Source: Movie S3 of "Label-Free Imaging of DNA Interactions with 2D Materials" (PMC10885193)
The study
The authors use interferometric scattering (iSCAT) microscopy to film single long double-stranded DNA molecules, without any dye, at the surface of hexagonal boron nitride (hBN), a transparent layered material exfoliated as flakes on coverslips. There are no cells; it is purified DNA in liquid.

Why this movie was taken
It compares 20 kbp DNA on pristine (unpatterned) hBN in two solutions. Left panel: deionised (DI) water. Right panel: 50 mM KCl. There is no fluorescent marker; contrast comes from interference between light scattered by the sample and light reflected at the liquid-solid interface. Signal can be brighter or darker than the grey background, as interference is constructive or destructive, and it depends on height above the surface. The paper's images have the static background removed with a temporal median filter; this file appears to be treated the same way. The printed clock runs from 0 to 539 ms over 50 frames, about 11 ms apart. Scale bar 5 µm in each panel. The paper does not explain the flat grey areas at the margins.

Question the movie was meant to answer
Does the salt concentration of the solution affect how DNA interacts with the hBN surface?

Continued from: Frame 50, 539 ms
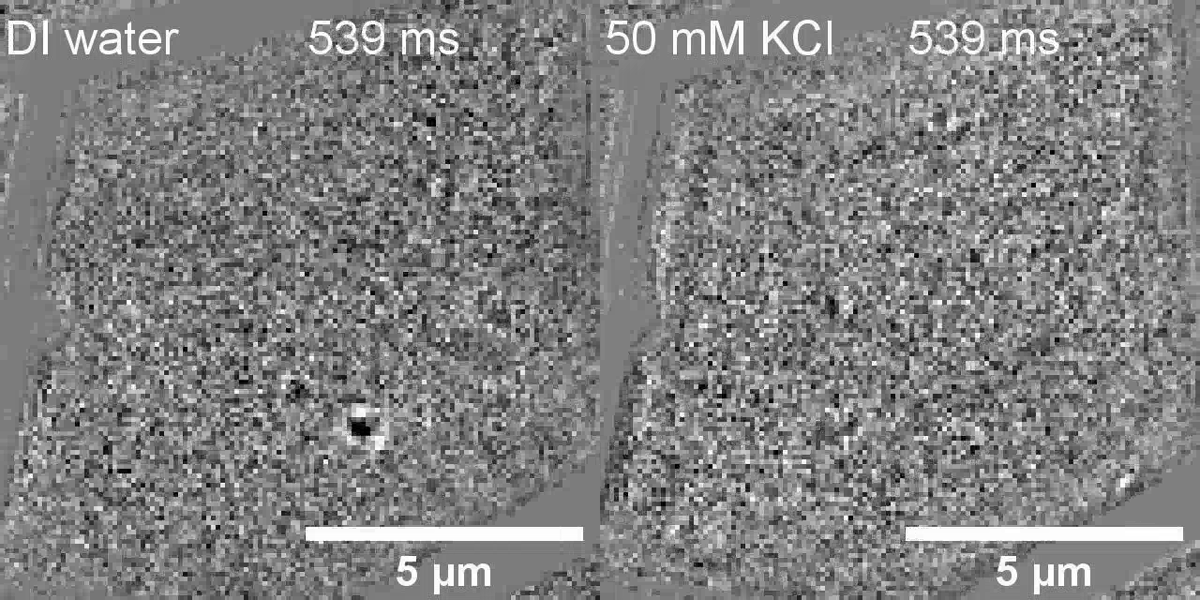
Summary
Purified 20 kbp DNA moves through liquid over bare hBN, driven by heat and possibly weak flow. It shows up only when light scattered by its segments interferes strongly near the surface. The two panels have the same flake outline, so they appear to show one flake in two solutions. In DI water no molecule is identifiable at 0 ms. A strong scatterer, probably a DNA coil, appears at 66 ms, and by 165 ms two are present. One wanders near the lower margin until about 352 ms, with others joining from 264–286 ms. The visible zone is nearly empty at 429 ms, then another strong visitor appears from 440 ms to the end. Each keeps moving, and its contrast often reverses sign, as height changes of around 100 nm or rearranged segments could cause; none is pinned. In KCl no strong scatterer wanders. An upper site fluctuates in place and reverses its contrast, perhaps tethered DNA. A spot at the lower right margin stays fixed through most of the movie and may be an edge feature or held DNA. The scatterers' identity as DNA is inferred.

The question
The movie answers this only partly. The two surfaces look clearly different: strong scatterers show in about 35 of 50 DI frames, but no strong wandering one shows in KCl. DNA therefore seems to move near pristine hBN visibly in DI water and much less so in 50 mM KCl. What the difference means is less certain. Movement does not prove absence of binding: short single-stranded DNA adsorbed on hBN still diffuses along it [PMC12177950], and one DI scatterer stayed in view for about 200 ms, so weak, mobile attachment is possible. The fluctuating upper site in KCl is compatible with DNA held by one part, but neither solution shows a clear arrival followed by lasting attachment. Screening should permit closer contact with a surface reported to be negatively charged in water [PMC12371888], yet fewer molecules near the surface, chance over half a second, or subtraction of already immobile DNA could each explain the quiet KCl panel. Repeats and unsubtracted frames are needed.

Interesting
First, the DI scatterers switch between single cores, paired lobes and reversed contrast within 11 ms (275–286 and 506–539 ms). The same paper's Movie S1 shows similar switching in one moving object, which the authors suggest is changing DNA conformation. I am confident of the switching but not its cause. Imaging DNA of several lengths alongside rigid beads, with calibrated height, would separate height from shape.

Second, the motion is faster than expected. The lower-margin scatterer spreads at about 2 µm²/s and the first one at about 5 µm²/s, against roughly 0.8 µm²/s that I estimate for a free 20 kbp coil. The spread keeps growing over several frames, so exaggerated single steps cannot explain all of it, and the object in Movie S1 is as fast. Smaller or compacted objects or local flow could explain it; the tracks are short, so confidence is moderate. Tracer particles and displacement statistics by DNA length would test it.

Third, the upper KCl site reverses its bright and dark sides (11, 209 and 539 ms) about twice as strongly from frame to frame as speckle does, independently of the slow brightening of the flake edges. A steady bright site in DI water does nothing similar and is probably a defect. Tethered DNA would fit, with moderate-to-low confidence, because another small flexible or loosely held particle would too. Filming the same flake before and after adding DNA, then washing with salt-free water, would decide.

